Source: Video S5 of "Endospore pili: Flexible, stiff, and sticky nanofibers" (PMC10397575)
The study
The authors use optical tweezers, video and electron microscopy to study endospore appendages (Enas), pili on spores of Bacillus paranthracis NVH 0075/95 (B. cereus group). There are two types: S-Enas, which are micrometres long, and L-Enas, which are hundreds of nanometres long. Wild-type spores are compared with mutants lacking one or both types, or lacking the exosporium (the loose outermost spore layer).

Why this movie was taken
It shows the ena3 deletion mutant (S+ L–), whose spores carry S-Enas but no L-Enas, in water on a glass coverslip. Single panel, bright-field, no fluorescent marker; pili are too thin to be seen. In these experiments a focused 1064 nm laser is used to try to trap spores and move them relative to the glass and to other spores. No clock or scale bar is printed; time per frame is not stated, and many frames are duplicates.

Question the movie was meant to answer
Can spores of this strain be trapped and moved, and how do they and neighbouring spores behave when this is tried?

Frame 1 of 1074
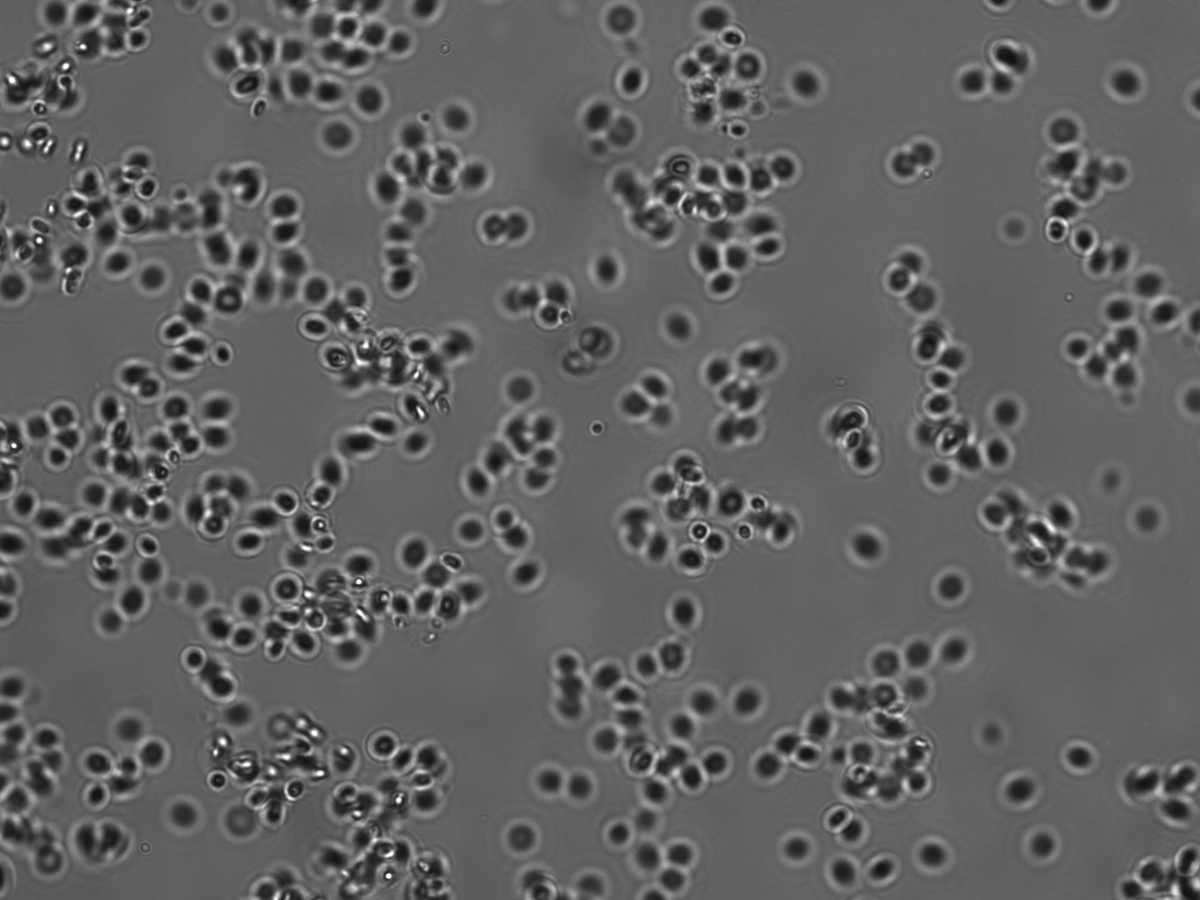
These are dormant *Bacillus* endospores, each a dehydrated core wrapped in cortex, coat and a loose exosporium. They have no flagella and almost no metabolism, so any movement should come from Brownian motion, flow or the laser. In this ena3 mutant the spore surface still carries micrometre-long S-Enas but lacks the short L-Enas. The pili are too thin to see here, so their action must be inferred from how spores move together.

The dense core refracts light strongly, which makes spores visible without label and lets a focused laser pull on them. Pulling one spore tests its attachments: a free spore should follow alone, a glued one should stay put, and a tethered one should drag neighbours or spring back.

At the start, most spores sit in loose clusters and short chains, with some singles and pairs between them. Their focus varies from sharp, bright-edged ovals to blurred dark discs, so the groups have depth and are not one flat layer on the glass. Several chain members appear separated by narrow gaps, which would suit long S-Enas bridging them, but chance settling or exosporium stickiness could give the same pattern. One still frame shows aggregation, not what holds it together, and no trapped spore can be identified yet.

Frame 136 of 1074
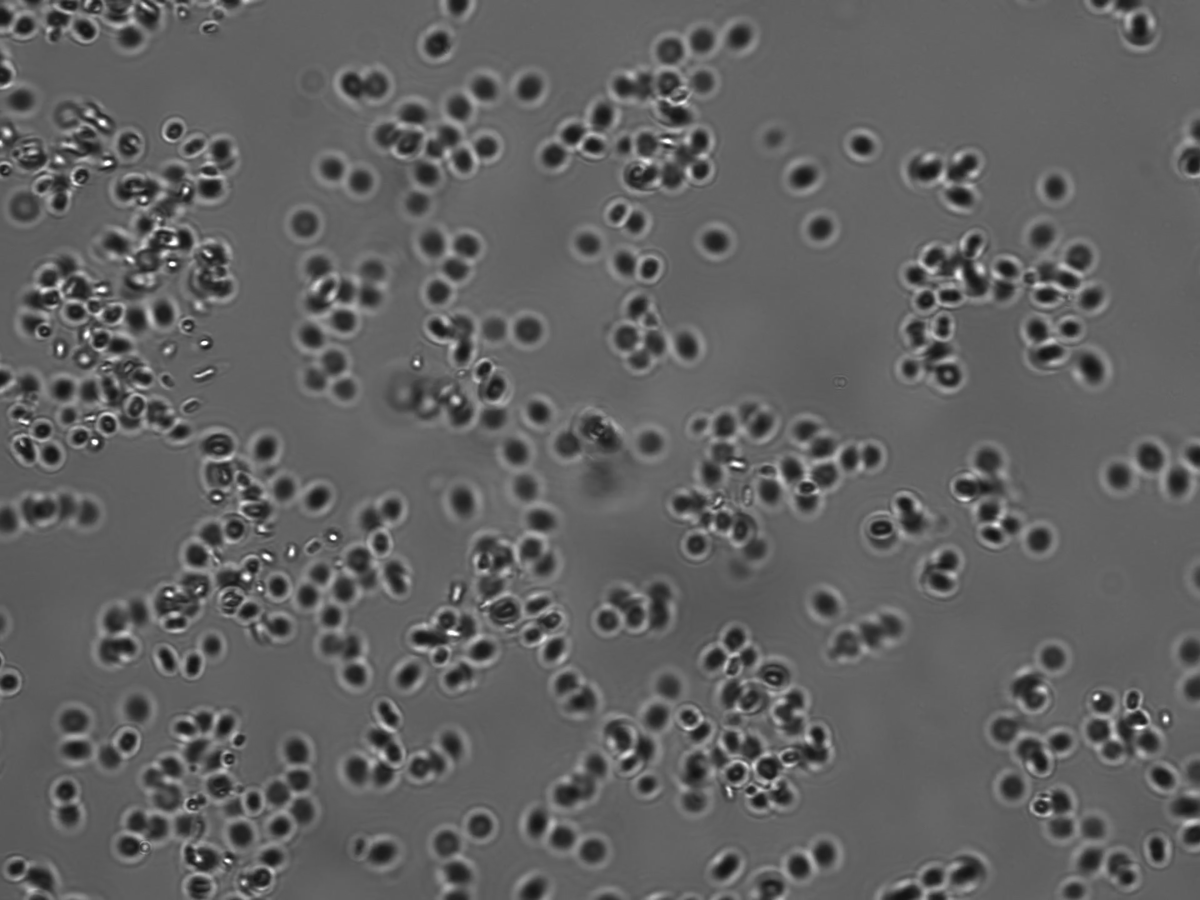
The laser is probably already holding a spore while the other spores are carried past it with the glass. A tiny ring stays at one point as the field slides by some thirty spore diameters, first along one axis and later sideways. The ring behaves as a captured object: around frames 103-115 the focus is empty, just after meeting a cluster, and a ring returns when the next cluster arrives, so one held body was lost and another taken. A spore held end-on would look like this, because rod-shaped cells turn along a trapping beam and show only their short cross-section (PMC6911073). The first ring is narrow, so a smaller particle is also possible.

Clusters that meet the focus are pulled about. An early group is rearranged and blurred there before the glass pauses. A later one strings out into a line of sharp, tilted spores leading to the focus, then its members blur, probably as light pressure pushes them along the beam. S-Enas could link such a line, as could exosporium adhesion, or the laser may draw in several spores at once.

Elsewhere singles, pairs and clusters shift together and keep their spacing. Isolated spores hold their places too, so they are probably stuck to the coverslip, since loose spores should have jittered and rearranged.

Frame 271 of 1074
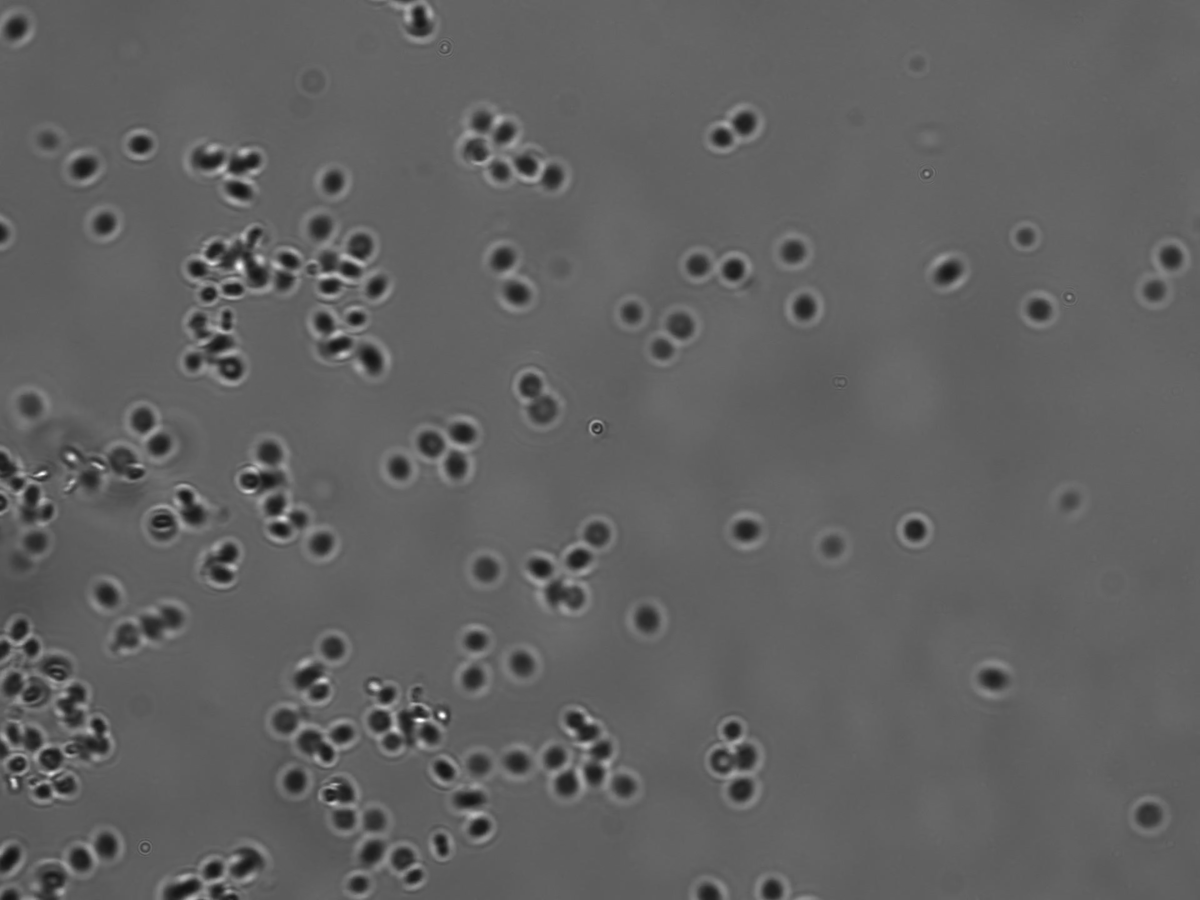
The laser keeps hold of its small ringed body while pulling on neighbours that are tethered or stuck. The glass carries the field sideways by more than thirty spore diameters into a sparser region, where isolated spores keep their places, so the thinning is travel and not dispersal. The ring stays put all the way. It is probably a spore held end-on, although its small size also allows a lesser particle.

Disturbance again occurs only around the focus. A row of spores crossing it becomes tilted and partly blurred, yet its remnants keep travelling with their neighbours. A four-spore group then passes almost intact, with one member slightly displaced. Last, the lower pair of a short vertical chain shifts about one spore length toward the focus, opening a gap from the upper pair. Both members move together and then travel on with the glass, probably because a bond holds them and a tether or renewed sticking stops capture.

S-Enas could provide such flexible links, but exosporium adhesion or both spores feeling the laser would also fit.

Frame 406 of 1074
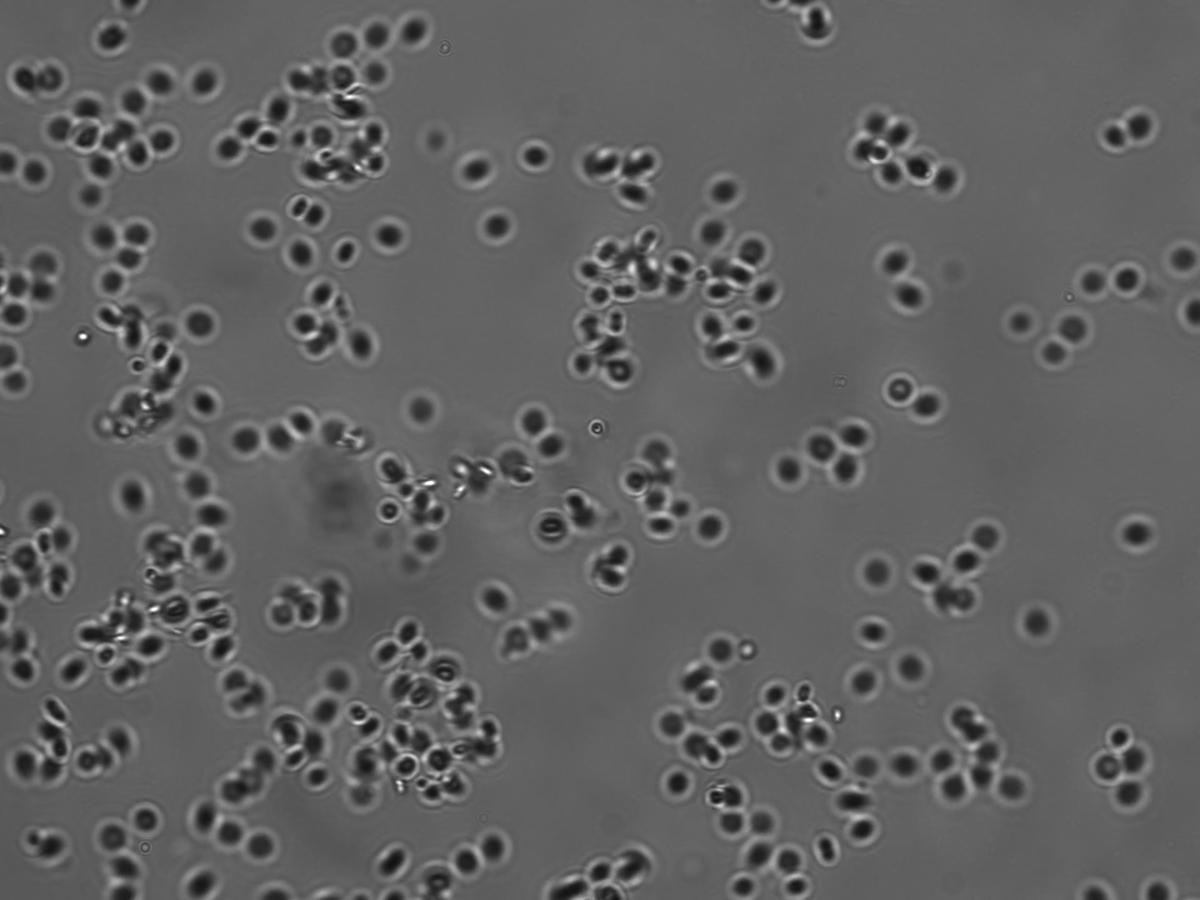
The spores near the laser focus respond as loosely mobile but retained objects: they turn or briefly change focus, but are not carried off. After a short continuation, the glass reverses and brings the crowded region back with its clusters almost unchanged, so most spores are held in place.

The pair displaced earlier passes the focus again. Its members overlap, then emerge tilted, the upper one having lagged by roughly one spore diameter and come into sharper focus. They remain together and rejoin the moving field, still separated from the upper pair. The laser probably rotated them about a flexible attachment. In the next group, one spore takes on a ringed appearance at the focus, then the group recovers its arrangement, probably after a slight lift or tilt.

A tiny particle shifts among otherwise stationary spores away from the focus. It is probably free in the water, which favours spore attachment over shared flow. S-Enas could be the tethers, but exosporium adhesion is not excluded.

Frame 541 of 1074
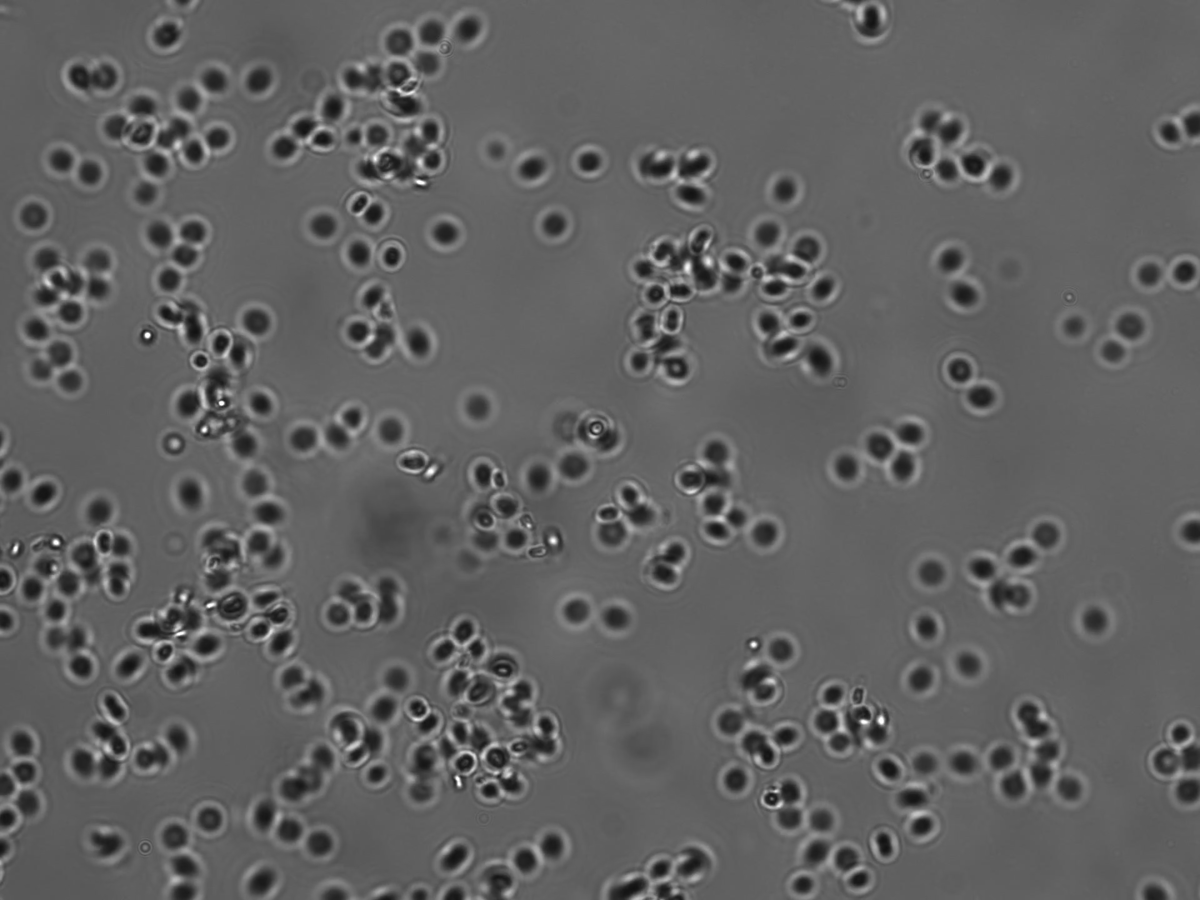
The held spore is now carried on a long trip with a partner trailing it, the strongest sign of linkage so far. As the glass leaves, tilted spores beside the focus are drawn out into a gapped line between their cluster and the focus, while distant groups keep their spacing. The body at the focus becomes larger and bright-centred, so the laser has probably taken one of them, held end-on. When the trap meets a group of about four spores, only about two stay behind. A dark blurred body soon drifts away from the focus, probably a spore knocked loose and pushed along the beam.

From then on a small sliver stays about one spore diameter from the held spore, although the glass moves through most of a twenty-diameter journey out and about as far back. It swings to a new side when the glass changes direction, as a body on a flexible link should. S-Enas could form that link, but exosporium contact or the outskirts of the trap could also keep it so near.

Back close to the start, the chain's cluster stays rearranged and displaced, so weak contacts probably slipped or re-formed. There a second ringed body separates beside the held one and blurs.

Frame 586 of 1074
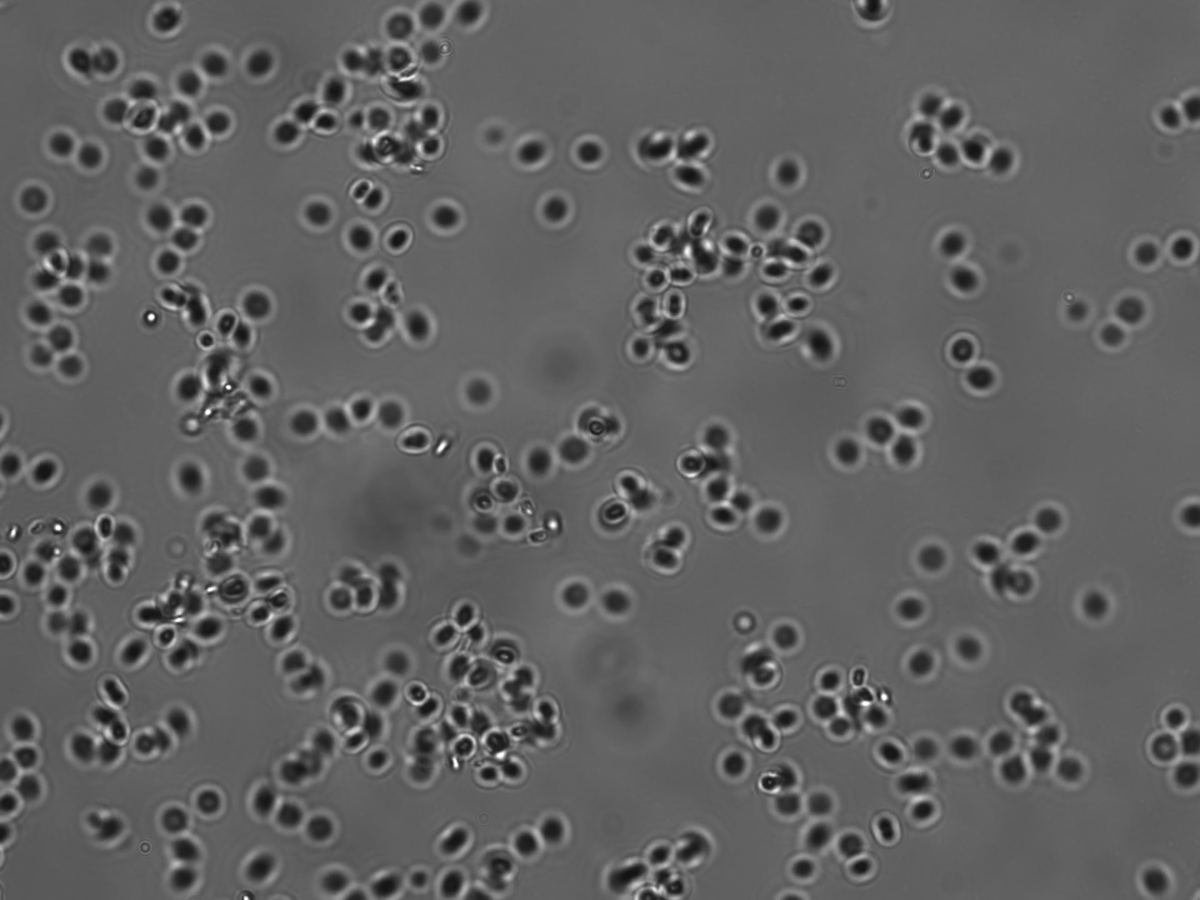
One spore beside the laser focus is now moving alone, without pulling its neighbours. Already out of focus at the start, it gradually drifts about two spore diameters beyond the slow glass travel and blurs further, so it is also changing height. Laser light probably pushed it axially out of the trapping region, although diffusion of a spore freed earlier also fits. Either way, not every spore here is bound by S-Enas or sticky exosporium.

Other spores jitter without leaving, mostly by only about a twentieth of their diameter. One member of a four-spore row swings into line, a spore in the cluster beside the focus tilts, and a few singles shift or turn slightly. These probably are Brownian motions on slack attachments, so even spores that stay in place are not all rigidly fixed.

The ringed body at the focus stays put while dark spores beneath it slide past with the glass, so it is held above them and is not bonded firmly to them. It is most likely a spore the laser holds end-on.

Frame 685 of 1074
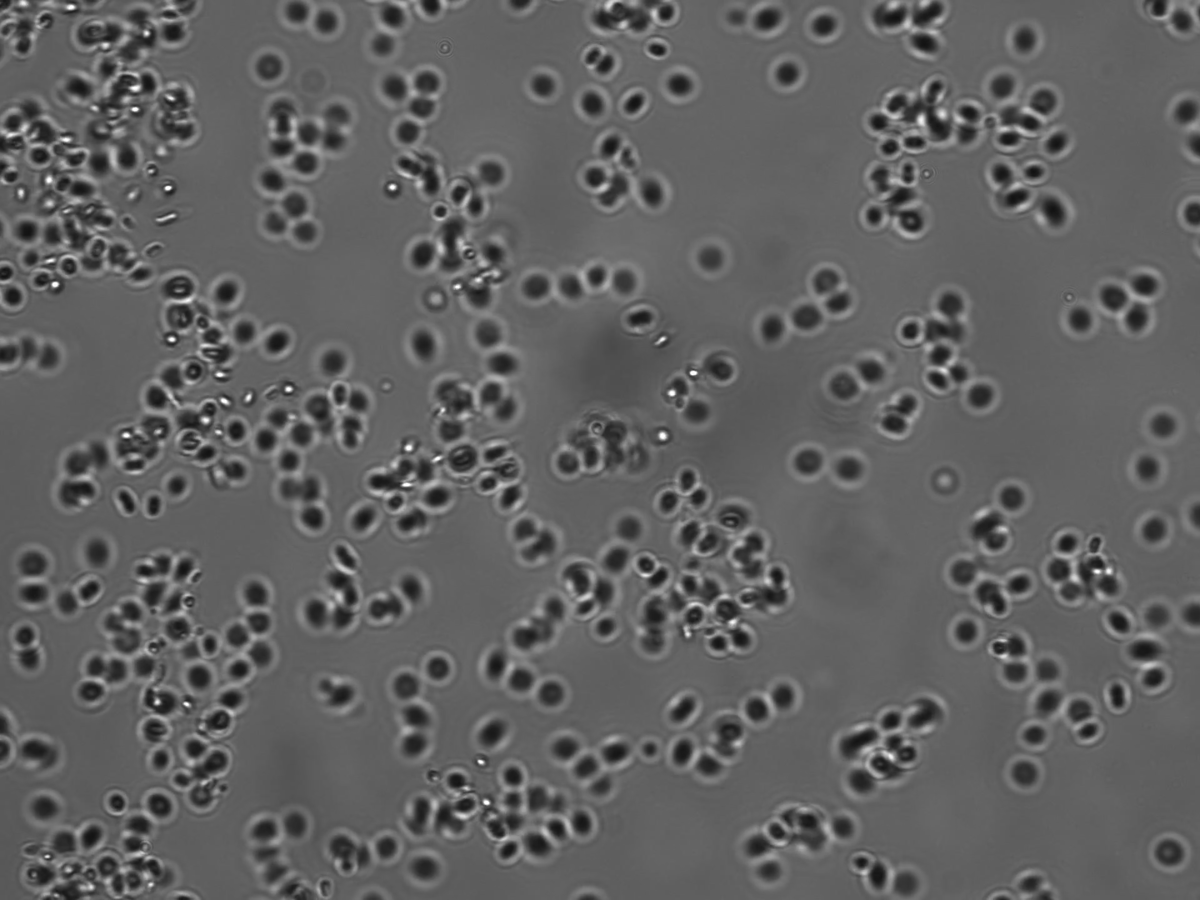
The laser drags spores out of one cluster while still holding its own, and some of them probably end up on the next. The cluster that had stretched toward the focus earlier is drawn in as the glass carries it past, and its members string out in a line while distant groups keep their spacing. Only about three or four then travel on with the glass. The compact group now at the focus, previously intact, looks larger and blurred, as if extra spores were piled onto it. The contacts can therefore carry force but also give way. S-Enas could act as the slack tethers, but exosporium adhesion or direct trapping of several spores would also fit.

A nearby chain responds more reversibly: its end pair, blurred and overlapping at the focus, separates and regains focus close to its old place, probably after being lifted or tilted on surviving attachments.

The ringed body keeps its place at the focus throughout, but its width and the brightness of its centre change as clusters pass. Something captured that tilts, shifts in height or is exchanged would do this. The denser area entering the field is glass travel, not new aggregation.

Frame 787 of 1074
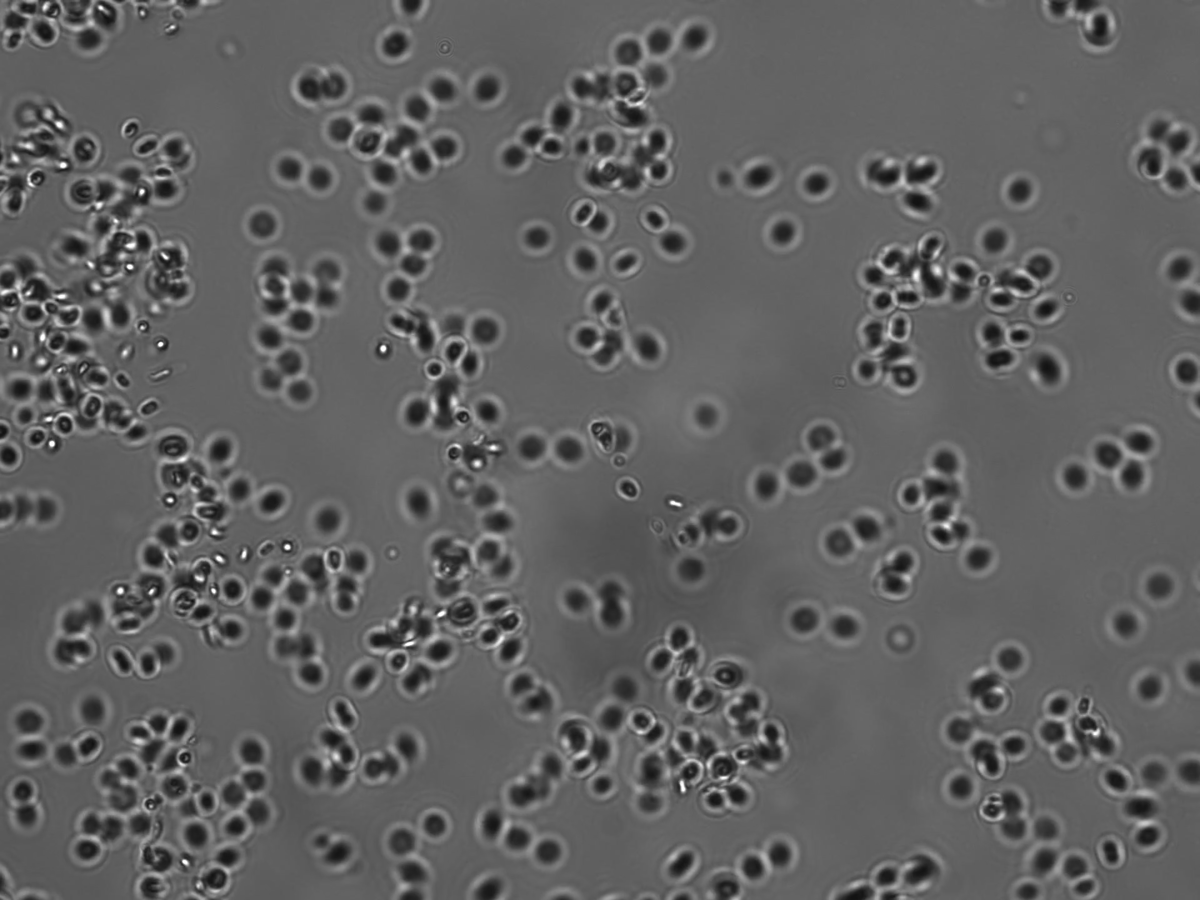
The laser now takes a spore out of a row and keeps it while the glass carries its neighbours away, with a second spore following. As the glass shuttles back and forth, a four-spore row loses its third member when it touches the focus, and the body held there becomes double, with a sharp, dark spore beside the ring. A tilted spore beside that row then leaves its place as well. On the return stroke the two empty places travel about ten spore diameters, while the tilted spore stays close to the trap. When the glass reverses, these spores are near the row again, one at the focus and the other trailing behind.

This repeated following suggests a captured spore pulling a partner on a slack link. A spaced line of small bright bodies also runs toward the next cluster, as a flexible chain might. Long S-Enas could bridge such gaps, though exosporium strands or separate optical forces could contribute.

The group onto which extra spores seemed to be piled soon travels on as about three spores, so the extras were probably held only by the laser, or were motion blur.

